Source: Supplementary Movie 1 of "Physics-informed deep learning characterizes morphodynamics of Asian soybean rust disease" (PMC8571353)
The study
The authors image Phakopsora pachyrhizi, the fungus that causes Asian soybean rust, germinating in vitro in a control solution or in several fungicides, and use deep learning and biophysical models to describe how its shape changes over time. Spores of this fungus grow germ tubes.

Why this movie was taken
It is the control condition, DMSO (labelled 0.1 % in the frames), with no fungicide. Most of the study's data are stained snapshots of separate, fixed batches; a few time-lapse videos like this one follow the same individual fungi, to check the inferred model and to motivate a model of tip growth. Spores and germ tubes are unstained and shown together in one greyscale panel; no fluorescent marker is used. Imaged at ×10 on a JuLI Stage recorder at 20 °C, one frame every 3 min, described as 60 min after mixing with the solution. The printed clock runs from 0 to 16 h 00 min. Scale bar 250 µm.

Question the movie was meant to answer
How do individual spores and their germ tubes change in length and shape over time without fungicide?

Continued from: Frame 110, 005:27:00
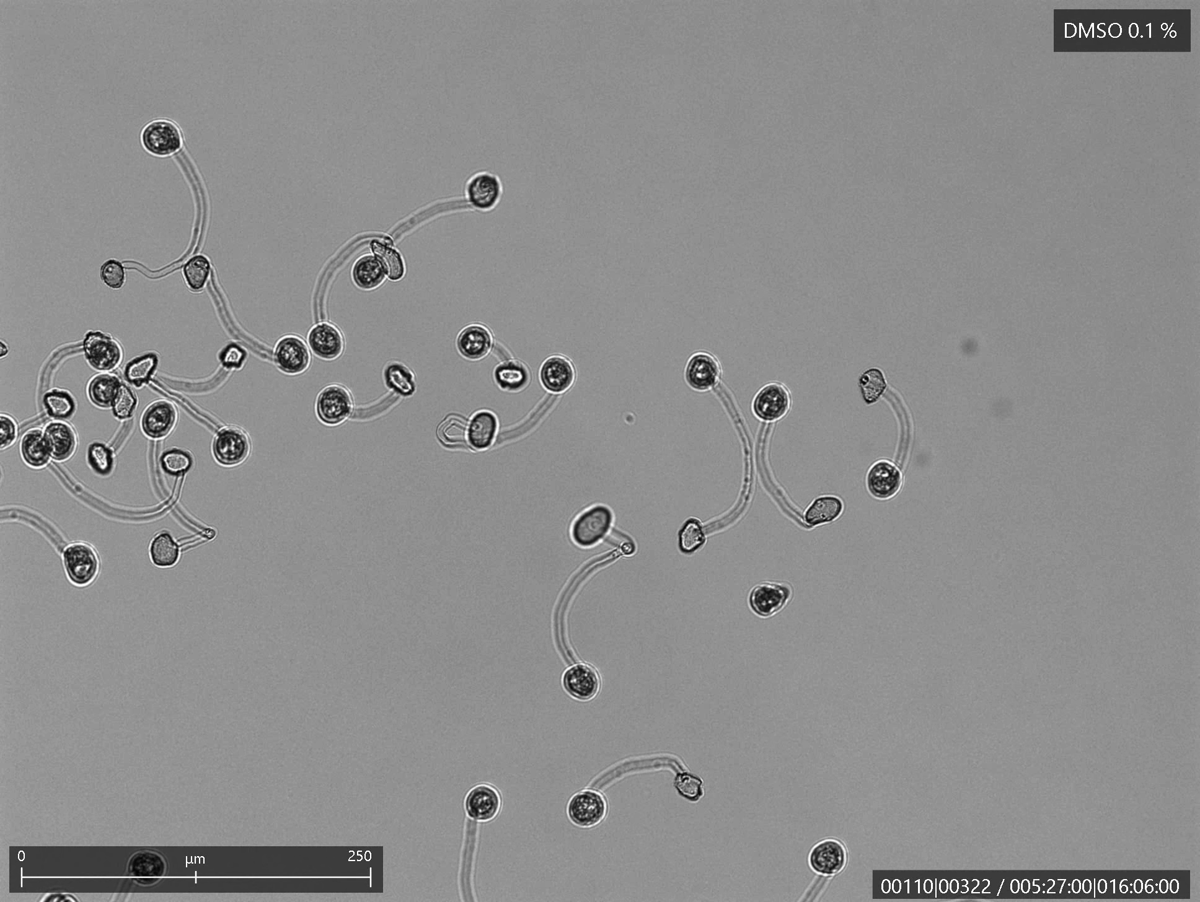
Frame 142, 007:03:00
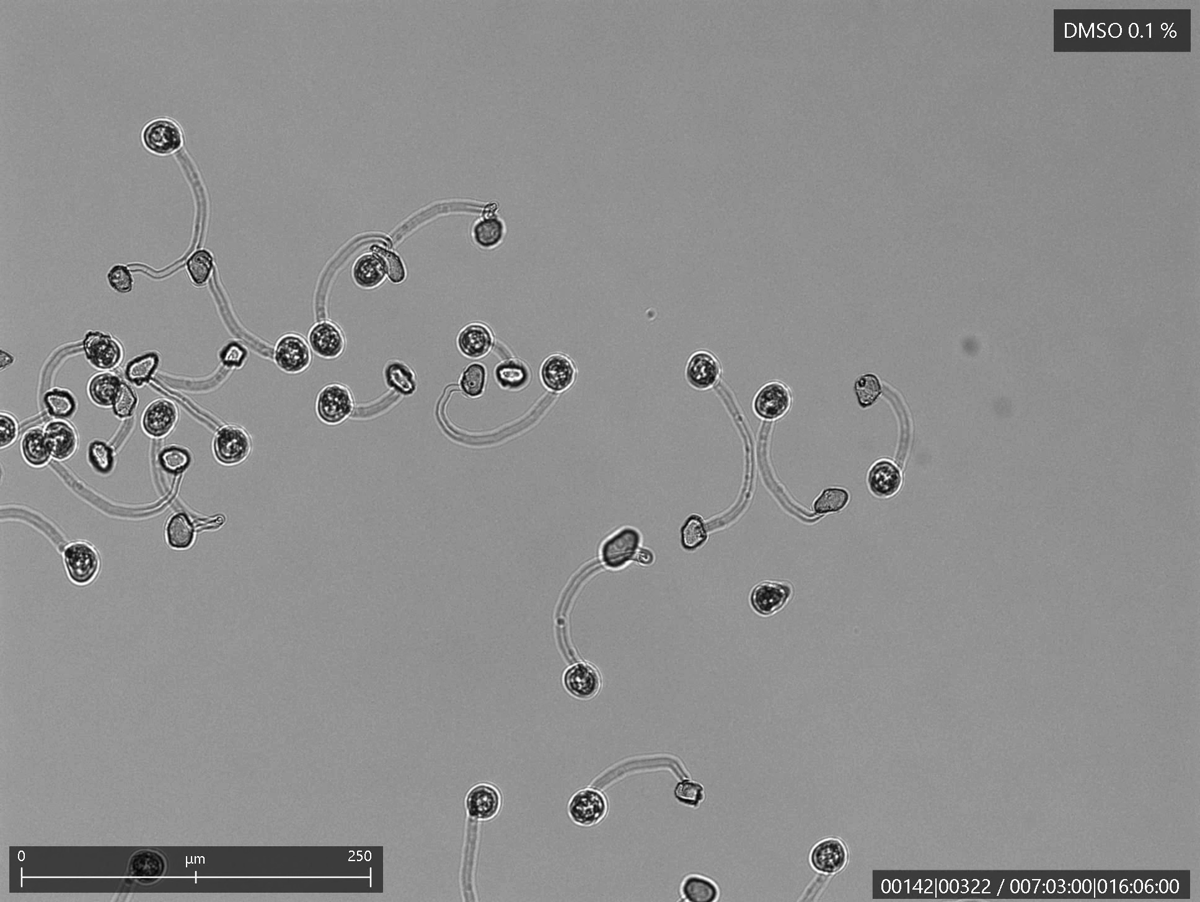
Elongation stays switched off after the transfer: the appressoria keep their positions and nearly constant diameter, the emptied tubes neither lengthen nor branch, and no head sends out a visible outgrowth in another 96 minutes. Inside the heads, however, the contents keep moving. Their fine granules give way to more distinct bright and dark inclusions, and the pattern is largely rearranged within an hour, while the late spore and the empty spores in the same field keep theirs. Focus is therefore an unlikely cause; lipid droplets or vacuoles are probably reorganizing in the newly filled cells.

Abandoned spores still move. Beside the short germling in the middle, an empty spore gradually swings about 35 µm and its folded tube base opens into a smooth arc; the upper spore swings off its tube end and exposes a sharp kink. Because the heads barely move, they are probably stuck to the surface while the spore ends stay loose. Fluid drift or relaxation of the pliable wall could drive this, since the spores swing in different directions.

The spore of the bottom germling and those of the crossing pair crumple or become angular, but some remain smooth, so buckling is not universal. The late spore is unchanged.

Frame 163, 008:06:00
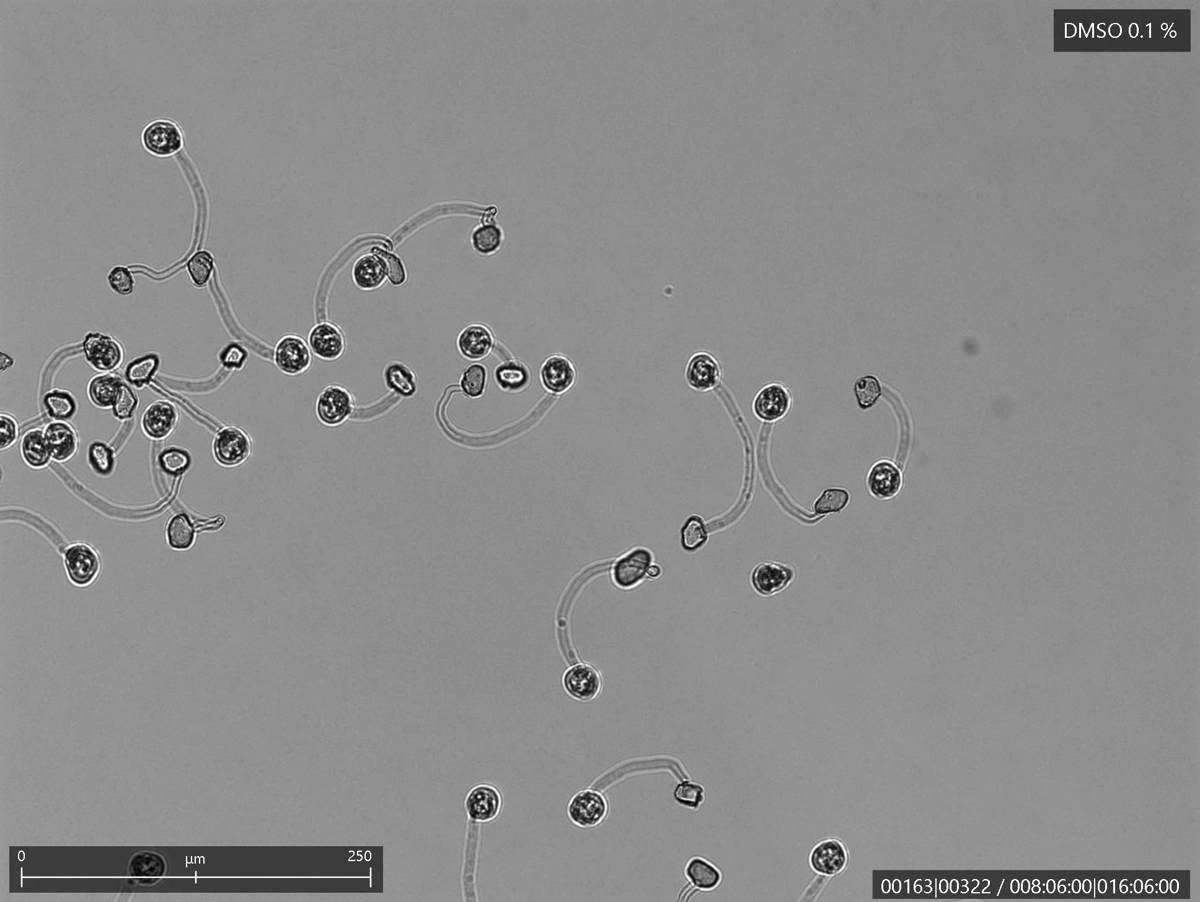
The germlings stay arrested after transfer: over another 63 minutes the appressoria hold their positions and almost their size, and neither heads nor emptied tubes produce visible outgrowth. The reserves appear to remain in the heads, whose inclusions keep rearranging; without a host no penetration structure can be seen. The head right of the short pair, smoothly round until now, begins to show slight corners.

Only loosely held spores move. The large empty spore in the lower centre swings about 15 µm by 7:12, then rests over its bent tube base. Faint lines now cross it in line with the tube, so they are probably the tube seen through the emptied body, although wall creases are possible. An empty spore at the lower edge also shifts and reveals its tube, while the attached heads stay put.

The late spore jumps about 14 µm after 7:54 and turns slightly, still with only a blunt projection. This suggests it is poorly attached, as expected without a germ tube and appressorium anchoring it; fluid movement probably displaced it.

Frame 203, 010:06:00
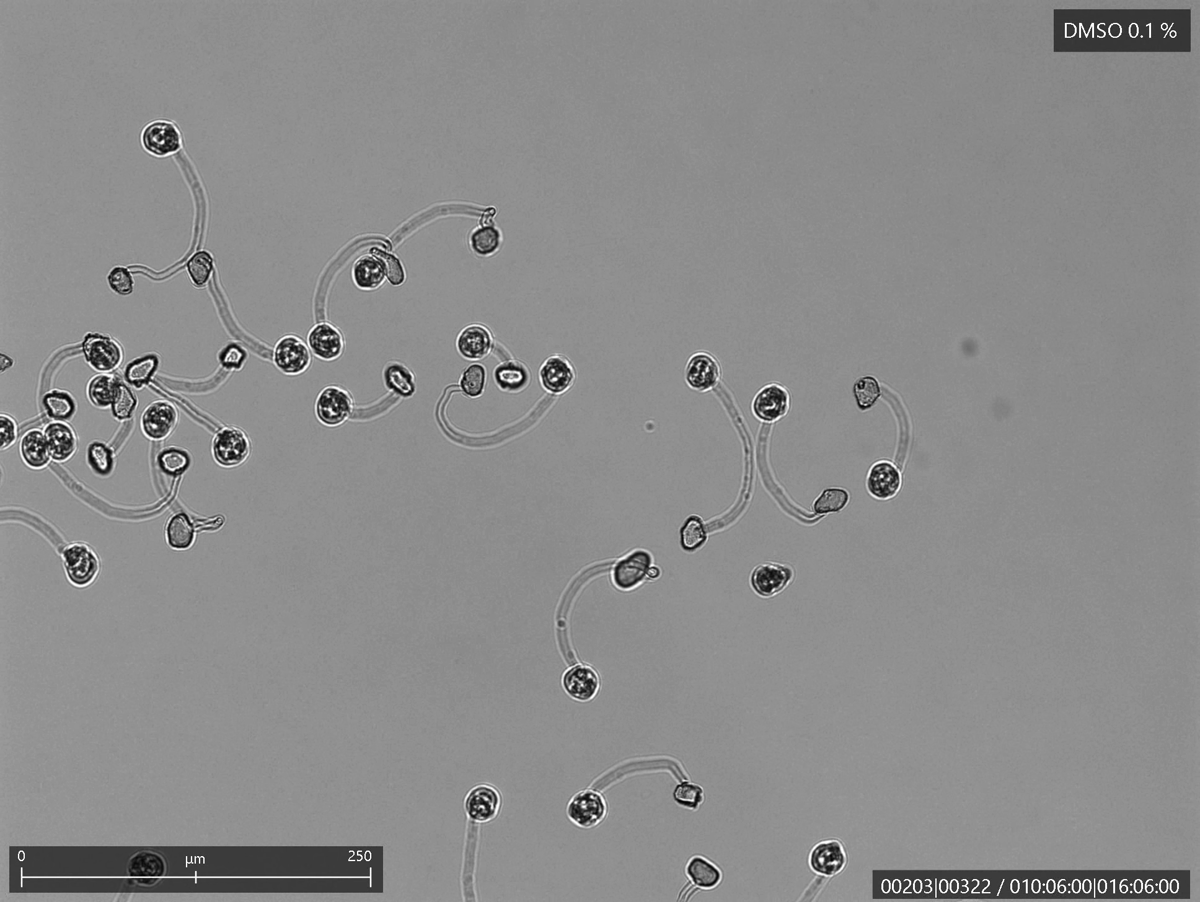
The appressoria start to lose their smooth outlines. In several, including the head right of the short pair and the one at the bottom, round margins become faceted or notched over these two hours, while the median diameter falls only slightly, by about 1%. No head sends out a visible outgrowth, and because the notched heads become no larger, the corners look like walls drawing in rather than new growth. A modest loss of turgor or water as reserves are used could cause this; a slow rise in medium osmolarity could do the same.

The contents change with them. Bright and dark inclusions grow more distinct, as in the hours before, while the ungerminated spore nearby keeps the same texture, so focus is an unlikely explanation. Lipid droplets or vacuoles are probably enlarging or moving. The heads stay dark and granular, with no sign of widespread lysis, so most of the transferred material still appears to be held there. Whether these cells are slowly metabolizing or beginning to fail cannot be read from unstained contrast.

The emptied tubes neither lengthen nor branch, and the empty spores now rest; their earlier swinging has subsided, which suits passive settling. The late spore shifts little, if at all, and still has only its blunt projection.

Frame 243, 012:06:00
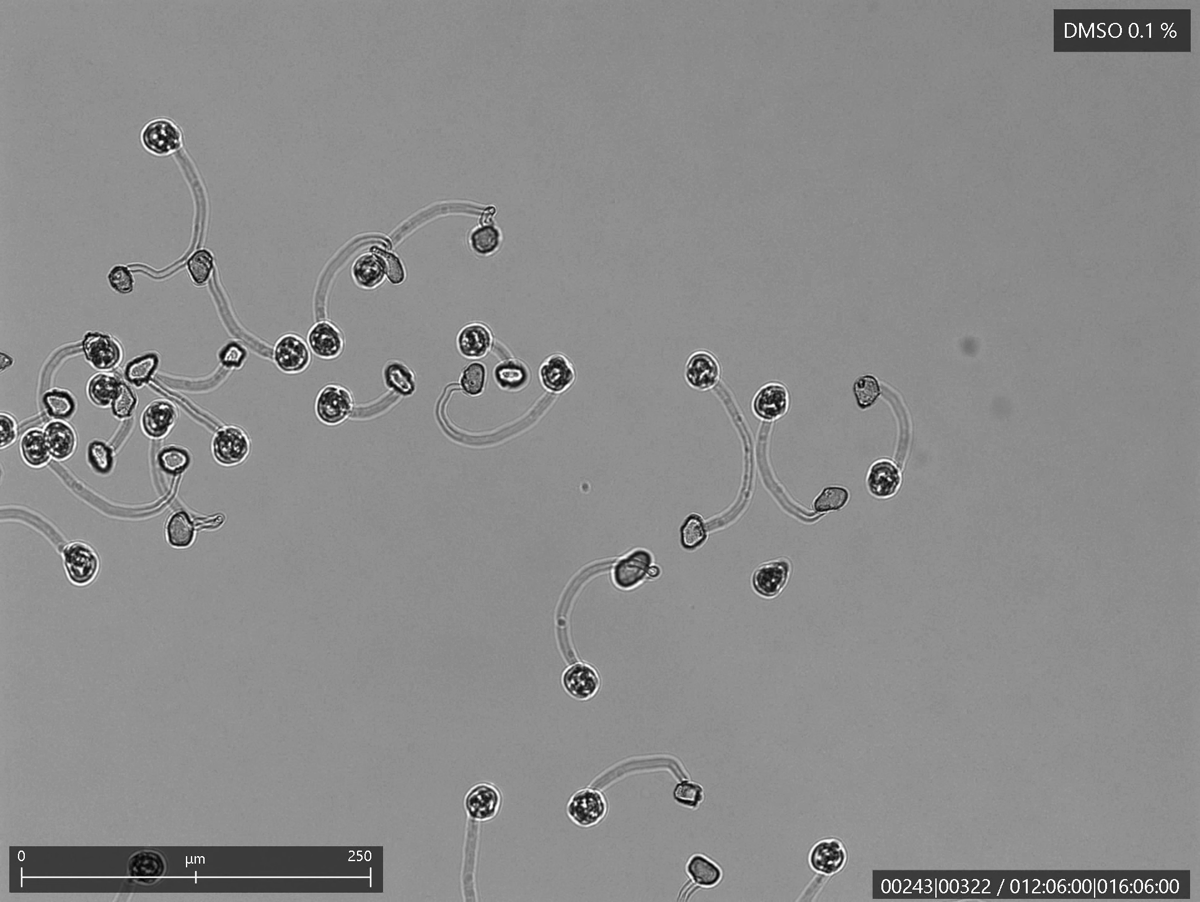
The germlings remain arrested at the appressorium stage, but the heads are no longer smooth spheres. Over these two hours the notches in the head right of the short pair deepen, and a head at the lower edge shows a similar indentation. Their diameters do not increase and nothing grows out, so inward buckling after a partial loss of turgor remains more likely than a new outgrowth, although unstained images cannot measure pressure.

Inside the heads, the inclusions are as distinct as before but shift more slowly: patterns an hour apart now resemble each other more than earlier in the night. Without a host, the fungus may be running down its activity while holding its reserves, but dormancy, slow metabolism and gradual loss of viability would look alike. The heads stay dark and granular roughly eight hours after transfer finished, so they have not obviously lysed.

The emptied tubes and spores hold their shape. A free particle drifts about 65 µm through the field, so the medium still moves slowly while the heads do not, supporting their attachment to the surface. The late spore only turns slightly in place, swinging its blunt projection without lengthening it, as expected of a loosely resting cell that never germinated.

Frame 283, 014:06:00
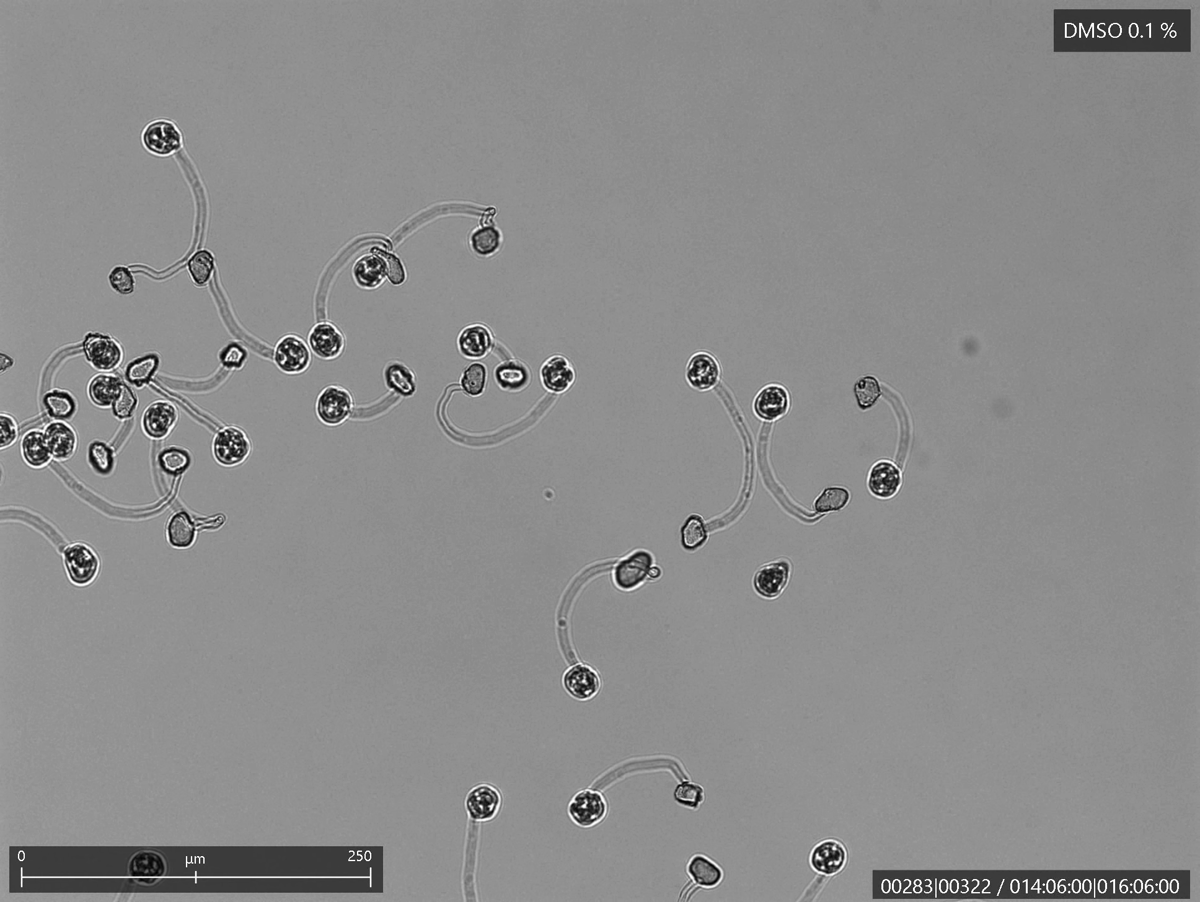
The germlings stay arrested at the appressorium stage for another two hours. No head enlarges or sends out visible growth, the emptied tubes neither lengthen nor branch, and the abandoned spores keep their outlines. Loose material in the medium still creeps by some 25 µm, yet the heads hold their places, again as expected if they are stuck to the surface.

The dents and facets in the heads persist, deep in the one right of the short pair and milder in others, while some heads remain nearly round. Loss of shape is therefore uneven between cells, which suits differences in their internal state better than one change in the medium acting equally on all, though unequal walls could also matter. Their inclusions still shift position over an hour, unlike the fixed texture of the empty spores, but they no longer become more distinct. The contents are thus not rigidly set, whether moved by living transport or only by diffusion in ageing cells.

The heads remain dark and granular, so nothing suggests widespread lysis. The late spore is still ungerminated, with its blunt projection unchanged.

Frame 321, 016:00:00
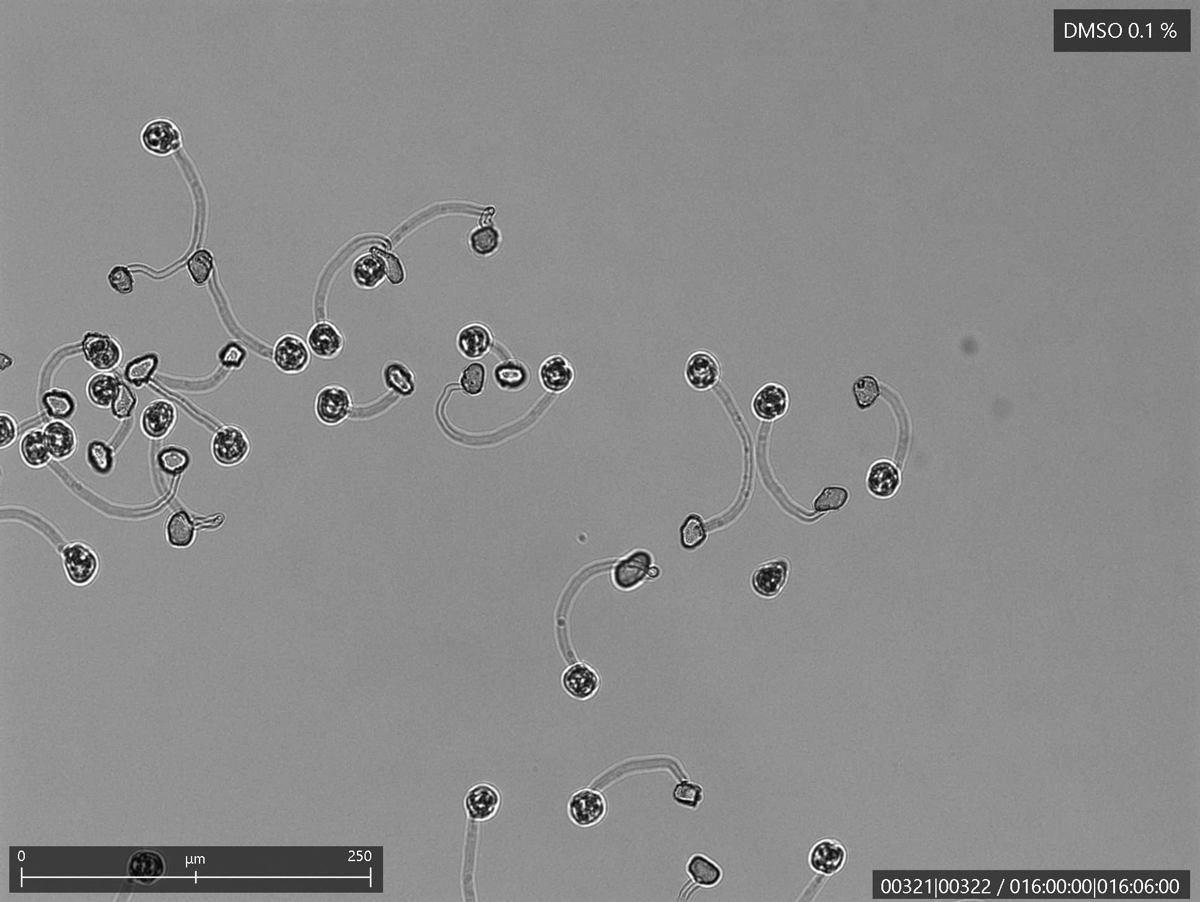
The germlings end the movie arrested at the appressorium stage, with heads slightly altered rather than frozen. Over nearly two more hours no head enlarges or sends out visible growth, and the emptied tubes and spores keep their shape. A free particle wanders, ending some 40 µm from its start, while the heads stay put, so they are probably still anchored. Many heads have lost about 3–4% of the diameter they had at 5:00, several are faceted or dented, and their contents are coarser and still shift from hour to hour. The ungerminated spore beside them keeps its size and texture, so these are changes in the heads, probably reorganizing reserves and partial loss of turgor. They remain dark and granular, without obvious lysis; viability is unknown. The late spore never germinates.

Without fungicide, then, shape change is front-loaded: tips extend at about 1 µm per minute, swell into appressoria by about 3:30, and receive the cytoplasm soon after. The following hours add no growth, only slow remodelling of the heads, probably because the contents are committed to a structure meant to penetrate a host that is absent here.

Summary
*P. pachyrhizi* urediniospores spend their stored reserves on one polarized growth phase, then move their contents into an appressorium. At 0:00 many spores carry a stubby tube and others only a bud or none. Tips then extend at roughly 1 µm per minute at nearly constant width, probably by turgor and wall delivery confined to the apex. From about 1:12 individual tips slow and swell, and by 3:30 tube elongation has essentially ended.

From about 2:09 finished germlings clear from the spore toward the swollen head, mostly at roughly 2.5–3.5 µm per minute. Most do so after swelling begins, although some spore bodies pale while their tips still grow. The last tubes clear by 4:09, and the youngest heads expand from about 18 to 22–23 µm. Many emptied spores become angular one after another, from before 3:00 until about 7:00, while tubes keep their shape. Heads then stay dark and granular, without visible outgrowth, to 16:00, but slowly change: their inclusions coarsen and rearrange until about 10:00, and several heads become faceted or dented from about 8:00. One spore never forms an elongated tube.

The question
The movie answers this clearly for the sequence of shapes and partly for exact lengths. Without fungicide, stubs (0:00) become long, often curved tubes (1:27), whose tips round into heads while some are still growing (2:27). By 7:03 each germling visible from end to end has a round head, an empty tube and a shrunken spore; at 16:00 lengths are the same, but many heads are slightly smaller and some no longer smoothly round. Length change is therefore confined to about the first 3.5 hours. Tubes stop anywhere from about 30 µm to about 160 µm, reflecting different germination and stopping times. Tilt, crossings, field edges and one small field limit precise individual rates. Fungicide effects cannot be judged from this movie alone.

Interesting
1. Short and long tubes both make appressoria, over about two hours. Surface contact could trigger the switch more than length does; on soybean leaves, making the surface hydrophilic reduces appressoria (PMC8448067). Confidence is moderate for length independence, low for contact in this movie. Test by comparing suspended germlings with those on surfaces of varied hydrophobicity or stiffness, with 3D tip tracking.

2. Contents clear directionally, two to three times faster than tips grow, and at similar speeds in most tubes. Vacuole expansion and cytoskeletal transport probably move cytoplasm into the head. In the smut *Ustilago maydis*, retraction septa leave empty hyphal sections behind an appressorium-forming tip cell (PMC3098242); something similar may seal the tube here, but no septum is seen. Confidence is high for direction, low for mechanism. Test with vacuole, lipid and nuclear dyes, plus actin or microtubule inhibitors added after swelling.

3. Emptied spores buckle while tubes keep their shape, and hours later several heads dent while their contents rearrange. The ungerminated spore nearby keeps its size and texture, so focus is unlikely. Septa may isolate the head, and later loss of turgor there may mark slow use of reserves or ageing. Confidence is high that the heads change, low for the cause. Test with a chitin stain for septa, viability dyes and osmotic shock, and by transferring late appressoria, still on a thin membrane, to soybean epidermis.

